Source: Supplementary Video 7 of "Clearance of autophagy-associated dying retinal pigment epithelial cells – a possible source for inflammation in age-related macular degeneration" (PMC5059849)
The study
The authors stress human retinal pigment epithelial (RPE) cells with serum deprivation and hydrogen peroxide to induce autophagy and cell death, then co-culture them with possible phagocytes, as an in vitro model related to age-related macular degeneration.

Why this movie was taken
ARPE-19 cells (human RPE line) were transfected with the autophagosome marker GFP-LC3 and treated with peroxide (1 mM, 2 h). The GFP-positive cells were sorted out and added to human monocyte-derived macrophages. Green is GFP-LC3 in the ARPE-19 cells; orange is presumably CMTMR, the dye the methods give for macrophages. Both overlie a transmitted-light (PlasDIC) image. Single panel, inverted microscope, 37 °C. The methods give one image every 5 min for 24 h, played at 24 fps, but this file has 143 frames, so its true interval and duration are uncertain. No clock is seen; the scale bar label at lower right is not legible. Triamcinolone treatment is not mentioned for this movie.

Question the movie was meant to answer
How do macrophages and sorted GFP-LC3-positive ARPE-19 cells behave together over time?

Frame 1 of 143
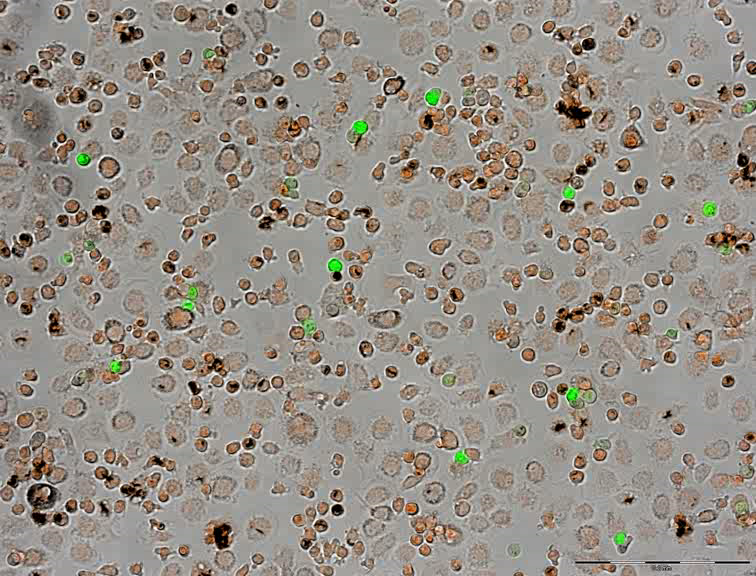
The system pairs human macrophages with stressed retinal pigment epithelial cells that may become their prey. In the ARPE-19 cells, LC3 is normally spread through the cytosol; during autophagy it is lipidated and inserted into autophagosome membranes, so GFP-LC3 can gather into dots. Peroxide damages these cells oxidatively, which can induce autophagy and, if severe, kill them. From other work, dying cells expose "eat-me" signals such as phosphatidylserine; macrophages bind them, wrap them in actin-driven membrane and digest them in phagolysosomes. The movie asks whether the macrophages find, hold and engulf these cells, and what becomes of their GFP-LC3.

At the start, the macrophages far outnumber their targets. Many are flattened, with broad, granular bodies adhering to the substrate, while numerous small, round, CMTMR-labelled cells lie singly or in clumps and are probably less spread or freshly settled macrophages. The sorted ARPE-19 cells are scattered and mostly round, as expected of detached, stressed epithelium. About a dozen carry strong GFP-LC3 filling the cell, with no dots resolvable at this magnification; others are faint, through low expression or perhaps leakage from damaged membranes. Several already touch macrophages, but a single image cannot separate chance contact from binding or uptake.

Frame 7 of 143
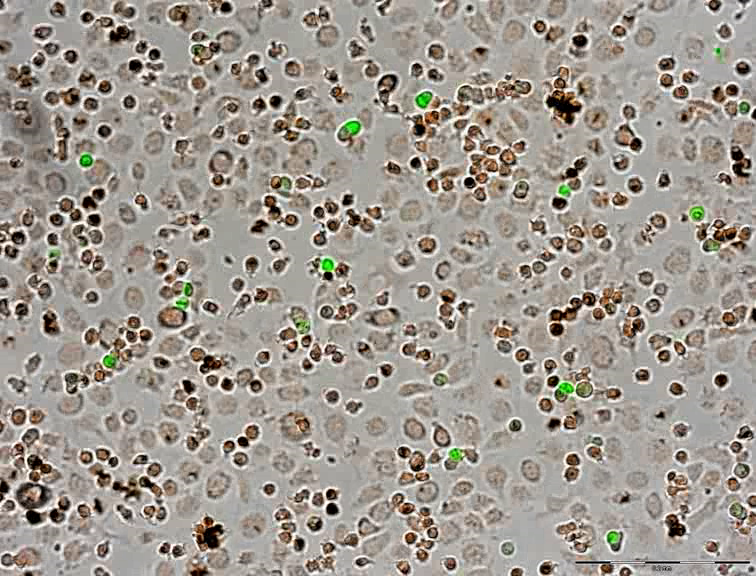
The small, round CMTMR-labelled cells are actively exploring, while most of the stressed epithelial cells stay put and keep their GFP-LC3. The round cells change neighbours from frame to frame, extend short projections, and repeatedly break up and re-form clusters. Because they move in different directions, this looks like amoeboid crawling rather than flow, supporting the idea that they are live, loosely attached macrophages. The flattened cells barely move; their fading detail reflects a focus shift, not detachment.

Several contacts persist despite this traffic. One bright ARPE-19 cell keeps the same dark, round neighbour beneath it as other cells gather around the pair, suggesting adhesion, perhaps through receptors for "eat-me" signals. Another goes from round to a broader oval along its attached partner, which could mean spreading, pulling or early wrapping, though defocus may exaggerate it. The strongly labelled cells remain bright and intact, so binding is plausible but engulfment or digestion is not yet shown.

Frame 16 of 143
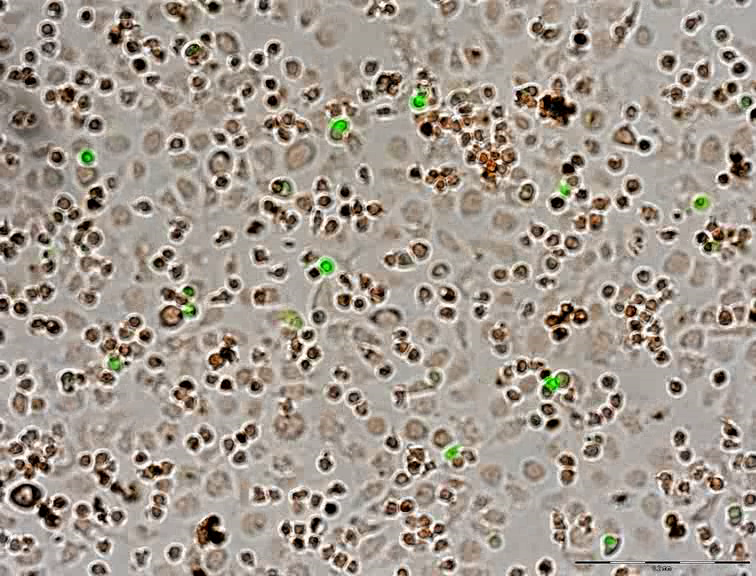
The macrophages keep trafficking past the stressed epithelium while a few tethers hold, and some weaker ARPE-19 cells seem to be losing integrity. The central bright cell keeps its dark neighbour, which shifts from beneath it to its side as other visitors leave. A partner that stays attached while repositioning suggests adhesion, but the GFP-LC3 body remains whole and round. The cell I described as stretching over its partner is rounder again, so progressive wrapping now looks less likely.

The clearest change is in a dimmer cell among macrophages below the central pair: its compact, textured GFP-LC3 signal gradually spreads into a faint haze. Peroxide-damaged membranes leaking cytosolic reporter could do this, as could flattening or early uptake, and overlap with CMTMR cannot separate these. An isolated labelled cell also dims without obvious macrophage contact, so GFP loss alone is not evidence of phagocytosis. Meanwhile, macrophages pack more tightly in one large cluster and split into smaller groups elsewhere.

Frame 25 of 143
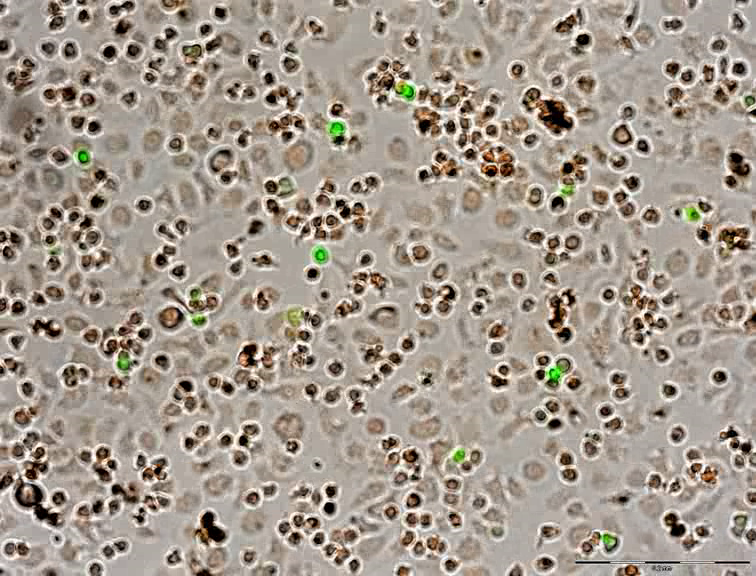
The macrophages now surround several stressed epithelial cells, but this is still recruitment and holding rather than proven engulfment. One strongly labelled ARPE-19 cell, lower in the field, sits inside a tight rosette of round cells, its GFP-LC3 outline uneven where they press against it. Most of these look like macrophages, but the largest, smooth and faintly tinted with GFP-LC3, is probably a second, weakly labelled ARPE-19 cell that has adhered to the bright one since the start. Another bright target, beside the large macrophage cluster, shifts together with an adjoining CMTMR-labelled clump and partly overlaps it, so it is probably adherent and being pulled along. The once isolated cell toward the right edge has moved and gained a macrophage contact.

Contact is not always stable: the central cell's dark partner swings below it and now appears separated by a narrow gap, which weakens my reading of this pair as a firm tether. The hazy, weakly labelled cell stays faint without clearly fading further, giving no sign of rapid digestion. The strongest GFP-LC3 signals persist, so most of these targets have probably neither leaked their contents nor entered acidic phagolysosomes, where GFP would be quenched.

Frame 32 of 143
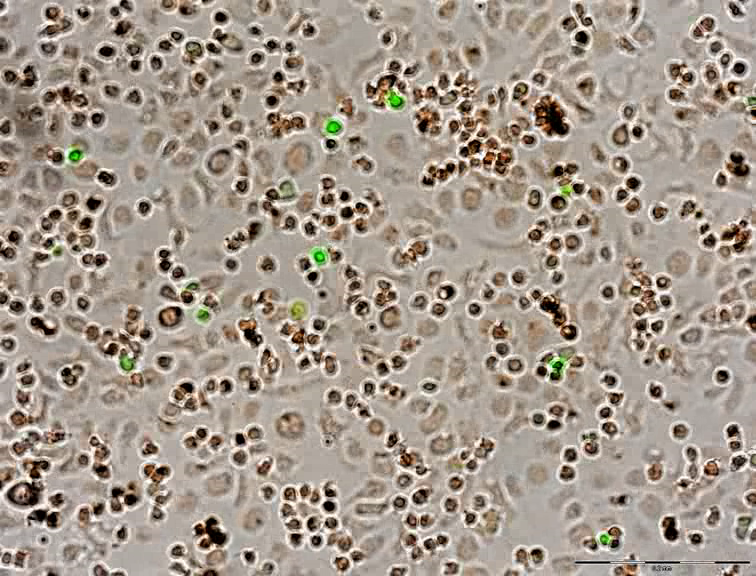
Some stressed epithelial cells now lose their remaining GFP-LC3 within a few frames. The cell near the right edge had already been dimming since early in the movie; its last signal falls away from around a dark centre over about three frames, leaving a small dark body in the same place that touches a neighbouring macrophage. A second cell, low in the field beside round macrophages, also shows a dark spot in its middle for several frames and then drops to a faint, flat trace almost at once. Such a final loss probably reflects membrane rupture and escape of cytosolic reporter. The dark centres could be condensing nuclei, or small macrophages lying on or pushing into the targets, so quenching after uptake is not excluded.

In the rosette, a dark round body likewise appears across the middle of the bright target, leaving GFP-LC3 as a patchy rim around it. The neighbours do not gain lasting signal, so a macrophage has probably climbed over the cell or pressed into it; biting or fragmentation is less well supported. The weakly labelled ARPE-19 neighbour meanwhile begins to lose its round outline. The central bright cell stays round, and its dark partner touches it again, so that contact is intermittent. Being touched therefore does not predict immediate loss.

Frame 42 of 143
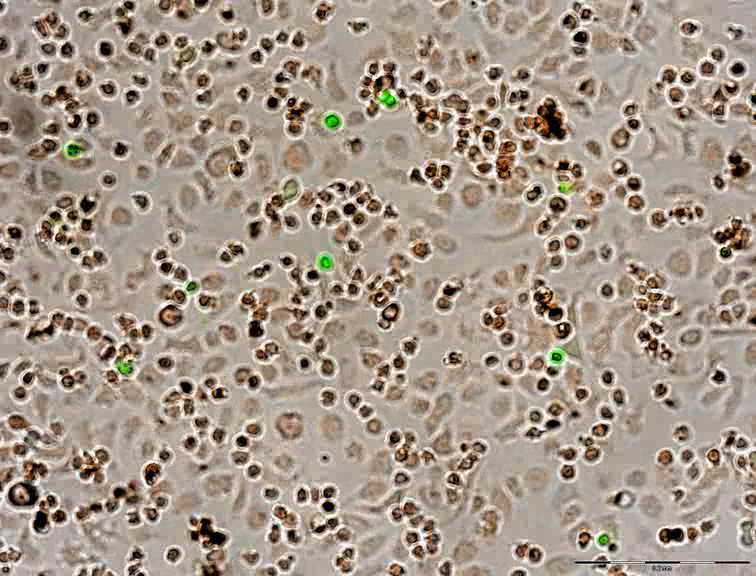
The stressed epithelium keeps losing cells one at a time, while the strongest ARPE-19 cells survive repeated macrophage contact. A moderately labelled cell near a large round macrophage stays bright and then loses its GFP-LC3 almost at once, leaving a diffuse trace. Soon afterwards the weak cell below the central bright one also disappears. Neither was visibly enclosed first, so membrane rupture remains the likelier cause, although uptake or lifting out of focus is possible.

Contact is now deforming at least one survivor. The cell held by the large macrophage cluster stretches and becomes two-lobed, perhaps pulled or nibbled by its neighbours, or blebbing as it dies. The rosette target regains much of its signal as one round body with a darker centre while the rosette loosens, so it was not fragmented. Its weakly labelled neighbour does the opposite of dying: it spreads from a round body into a flat wedge with drawn-out corners. Spreading needs adhesion and working actin, so this is probably a living ARPE-19 cell recovering from detachment. The central cell's partner leaves and a dark cell later returns, while another bright cell loses its neighbour and stays intact, so many contacts are reversible.

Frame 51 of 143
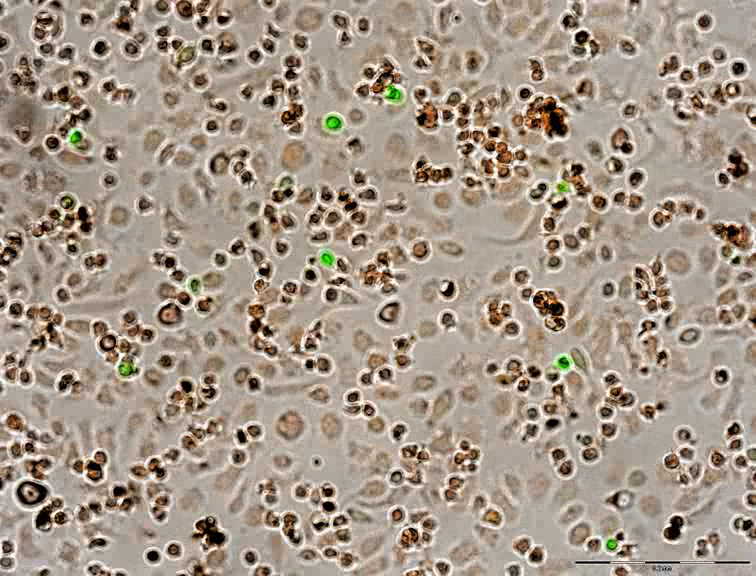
The strongly labelled epithelial cells mostly hold out over this interval, while the macrophages gather into tighter clumps and keep testing them. The isolated bright cell stays round with its GFP-LC3 intact. The central one receives several visitors, one briefly lying against its upper edge, and changes from round to narrower and more angular without losing signal. Macrophages may be tugging on it, or it may be shrinking as its injury progresses; its reporter has not visibly passed into a neighbour. The cell at the edge of the macrophage cluster keeps its lobed shape, which argues against rapid biting or swallowing.

The clearest change is in the bright cell near the left edge. A dark round body fills its middle for several frames, leaving only a rim of GFP-LC3, and then the bright signal returns by the end. A cell that had ruptured could not refill, so the reporter was probably masked by a macrophage that climbed over it or pressed into it; a brief change in the target's own shape or density is possible.

The rosette target stays bright, and its weakly labelled neighbour narrows from a wedge into a spindle, further support for a living, attached ARPE-19 cell. Other weakly labelled cells left of centre stay pale but whole, so low signal alone does not mean death.

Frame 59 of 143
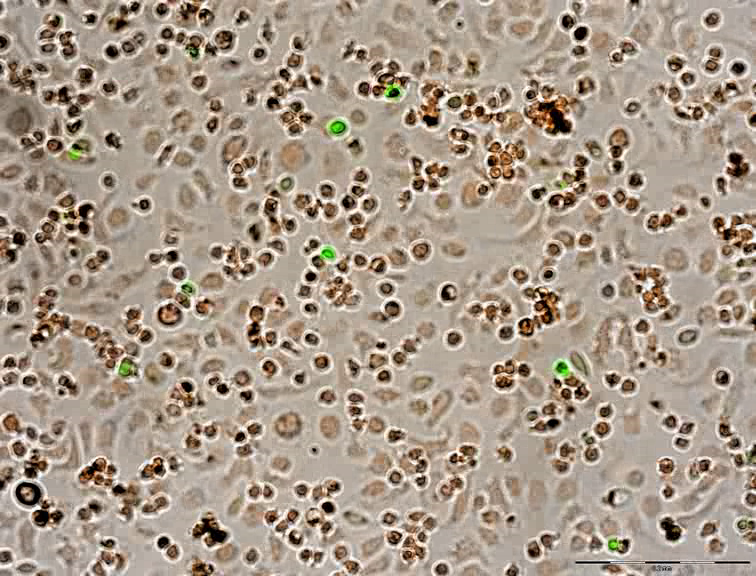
Two stressed epithelial cells are losing their reporter while macrophages crowd them, and this time the loss takes several frames rather than one. Right of the main macrophage clump, an ARPE-19 cell touching a CMTMR-labelled group, already much dimmer than at the start, weakens to a faint smear as macrophages close over its position. Near the left edge, the cell that was masked earlier now has a small dark body at its side rather than in its middle, and its GFP-LC3 shifts away from that body and pales. Slow leakage through damaged membrane, piecemeal removal, or uptake with GFP quenching in an acidifying phagosome could each do this. The dark body keeping beside the fading cell makes a macrophage role more plausible, but simple covering of the signal remains possible.

The lobed cell at the cluster edge now carries a dark body across its middle, with GFP-LC3 around it. A macrophage has probably crawled over or pressed into it; internal collapse is an alternative, and no enclosure is visible. The isolated cell, with little contact, stays round and bright, while the central cell remains bright and angular despite its neighbours, so contact alone still does not decide fate.

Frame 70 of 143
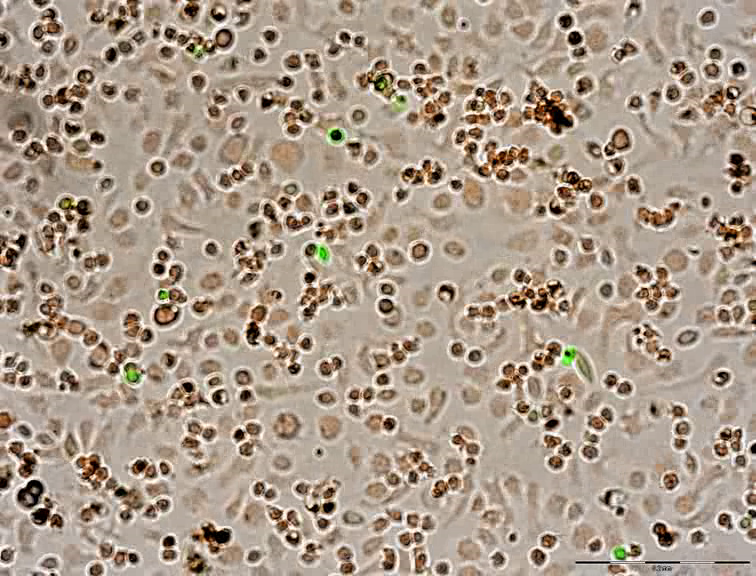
The macrophages may now be taking material from the stressed epithelium, most clearly at the cluster edge. There the lobed ARPE-19 cell holds strong GFP-LC3 for most of the interval, then its signal separates: part lies within or around a CMTMR-labelled macrophage, while the rest, just outside, quickly pales to a faint body. Biting off a piece and then rupturing the damaged remainder would fit, which weakens my earlier argument against nibbling, but a macrophage lying over a fragmenting cell could look the same. A mixed GFP and CMTMR signal in a clump near the left edge is also compatible with uptake, while the irregular patch nearby disappears.

The formerly isolated cell abruptly gains a dark round centre ringed by GFP-LC3, just as a dark cell reaches it. A macrophage has probably climbed onto or pressed into it; internal condensation is less likely at this speed. The central cell elongates beside a dark neighbour but stays bright, as does the rosette target, so killing remains uneven.

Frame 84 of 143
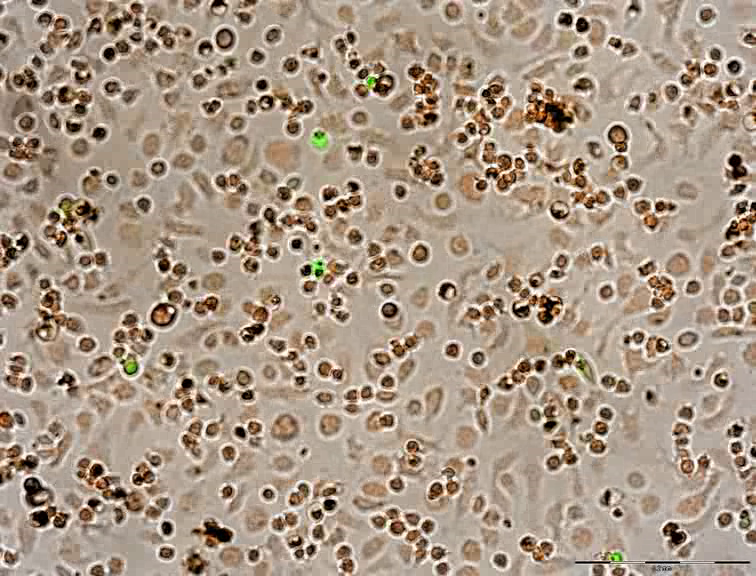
The macrophages now appear to be pulling a surviving epithelial cell apart. The central ARPE-19 cell shifts toward a macrophage clump, trailing a thin GFP-LC3 strand from the side it left. Such a strand suggests a stretched attachment left behind as neighbours drag it, though the cell may be crawling. Once among them, its compact signal breaks into bright patches between dark cells, consistent with piecemeal biting or with apoptotic fragmentation. No patch is clearly inside a macrophage.

The formerly isolated cell fills in again, and a dark body then appears at its edge, so a macrophage had probably crawled over it; its reporter had been masked rather than lost.

Other targets fail. A small bright cell at left shrinks to a trace within a few frames as a macrophage overlaps it. The rosette target, now beside the spindle, stretches against that cell's flank and breaks up among arriving macrophages; small spots of mixed GFP and CMTMR signal appear on them, compatible with taking up pieces or with debris stuck to their surfaces. The spindle keeps the weak tint it had before, so most of this is its own GFP-LC3 rather than material received. At the cluster edge, the paler remnant disappears, but a compact GFP-LC3 body persists against a macrophage, so any uptake there has not yet quenched it.

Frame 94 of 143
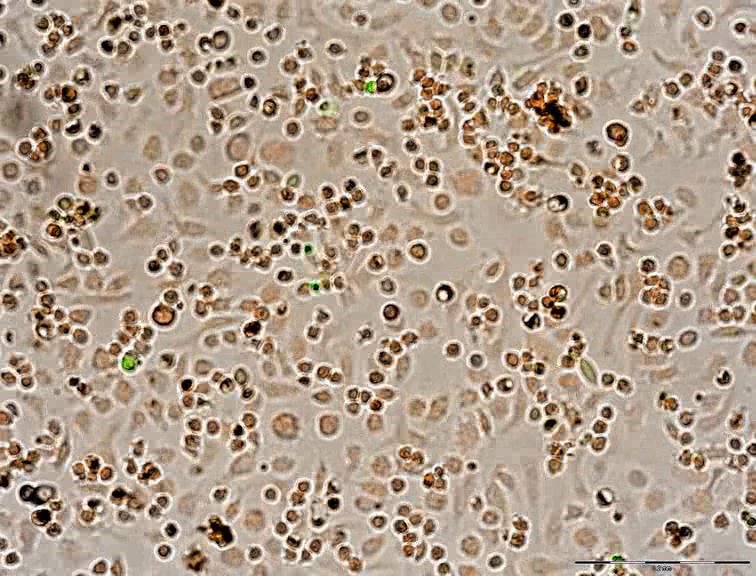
The macrophages now seem to be dividing the central epithelial cell among themselves. Its GFP-LC3 patches first resolve onto two adjacent dark, round cells, which then move apart, each carrying signal over its dark body, with a brief haze around the lower one. Labelled material travelling with separate mobile cells strengthens the case for piecemeal uptake over simple tearing. Fragments stuck to their surfaces, or two drifting apoptotic bodies, remain possible, since CMTMR is not distinct in these cells.

The formerly isolated cell finally fails. With a dark macrophage still at its edge, its GFP-LC3 stays strong at first, then pales over a few frames into a ghost that shifts along with that neighbour. Membrane leakage while the macrophage drags the remnant fits best; early digestion is less certain, because the pale material lies outside the dark body.

The bright cell held below the macrophage chain at left and the compact body at the cluster edge stay labelled, so prolonged contact has still not led to reporter loss there. Where the rosette target broke up, only faint mixed spots remain on the macrophages beside the spindle-shaped ARPE-19 cell, which stays intact.

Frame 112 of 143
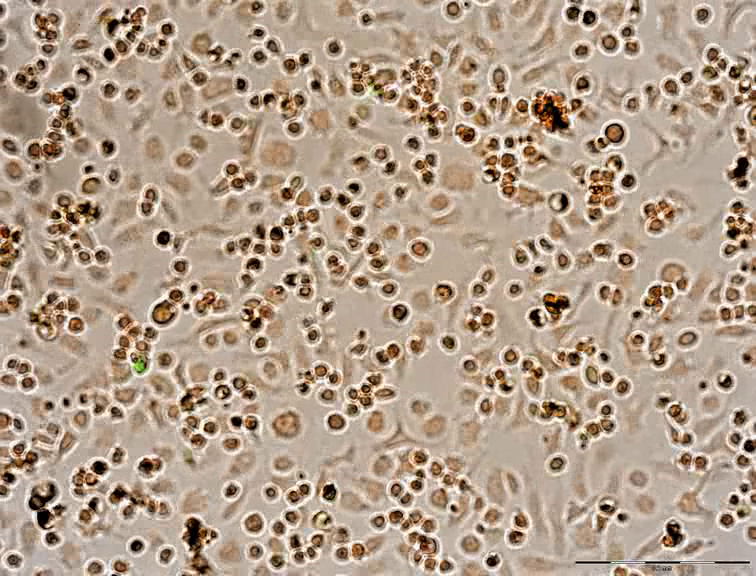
The last strongly labelled epithelial material is failing in turn, leaving one bright ARPE-19 cell in clear view, held below a chain of macrophages at left. The two pieces of the central cell go separately: the lower loses its compact GFP-LC3 early, while the upper stays bright around a dark centre, then fades to a thin, pale streak. The body by the upper macrophage cluster follows later, darkening and shrinking before it becomes a fuzzy smear among those cells. Smearing before the end suggests membrane rupture and reporter escape more than quenching in sealed phagosomes, which weakens my reading of the central pieces as swallowed; they may have been surface-bound fragments or apoptotic bodies.

At the lower edge of the field, another ARPE-19 cell gives the movie's most uptake-like sequence. Pressed against a CMTMR-labelled macrophage, it loses its round shape, a haze appears, and its GFP-LC3 becomes mixed spots over that macrophage, which then keeps a weak tint that fades over several frames. Uptake of fragments with quenching would fit, but the macrophage lies partly at the image border and could simply overlie the debris.

The survivor at left shifts slightly with its macrophages and becomes narrower and more angular where they press on it, yet keeps its GFP-LC3. Its membrane is therefore probably still intact, and neither complete engulfment nor digestion is evident.

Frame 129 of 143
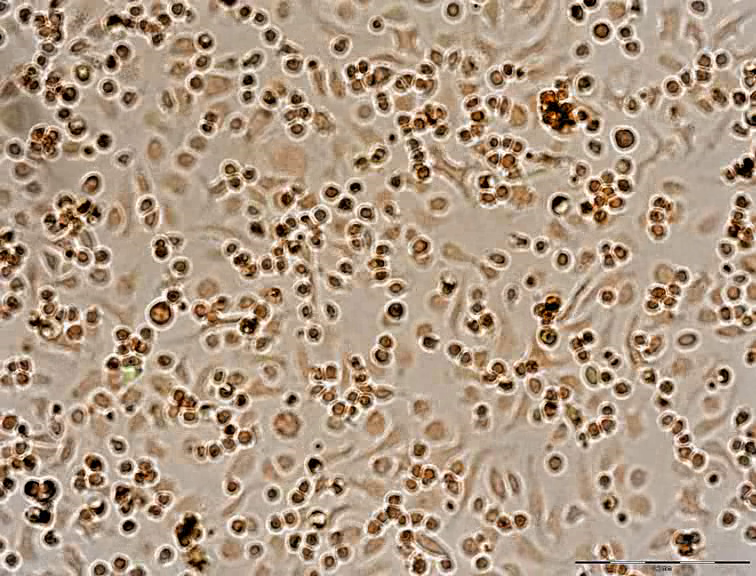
The last clearly bright epithelial cell now fails while still attached to its chain of macrophages. Its GFP-LC3 stays strong at first, then narrows around a dark centre as the macrophages press close. That shape lasts for several frames: a macrophage has probably moved over the cell or pushed into it, though shrinkage and condensation of a dying cell, or early engulfment, could look the same. The signal then widens, and by the end only a pale, edgeless haze remains beside the macrophages.

Shrinking and then spreading fits a damaged cell whose membrane finally ruptures and releases cytosolic reporter. The haze lies mostly outside the neighbouring cells, so quenching in a sealed phagosome fits less well, although uptake of a non-fluorescent remnant cannot be excluded. The faint smear at the upper cluster is also gone. The macrophages keep crawling and regrouping, so they outlast their targets, but none clearly carries a GFP-LC3-filled body.

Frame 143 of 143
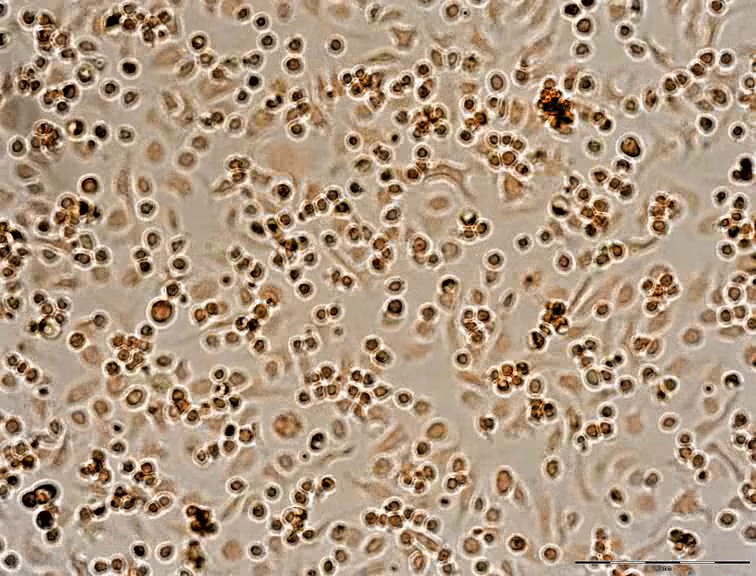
The last brightly labelled epithelial cell finishes dispersing while the macrophages stay alive and mobile. Its GFP-LC3 haze thins over the first few frames and is barely detectable by the end, with no compact bright body re-forming. Reporter diffusing away from a ruptured cell would do this. The macrophages that held it stay and close into a tighter clump over the site, so they may be clearing remnants that no longer fluoresce, but none visibly gains GFP-LC3.

Elsewhere, round macrophages still swap neighbours and regroup. The flattened cells travel little, but at least one changes its outline and extends processes, so the culture itself has not collapsed. The cell that spread into a spindle is also still there, shorter and oval, intact beside its round neighbours, though its weak GFP-LC3 no longer stands out clearly. If it is ARPE-19, at least one stressed epithelial cell outlived macrophage contact.

Across the movie, macrophages recruit to, hold and deform the ARPE-19 cells, and may bite pieces from some. Because the targets lost signal one by one, often abruptly, uniform bleaching is an unlikely main cause. Peroxide injury, perhaps hastened by macrophage handling, probably ended in membrane failure; complete engulfment and digestion remain unproven.

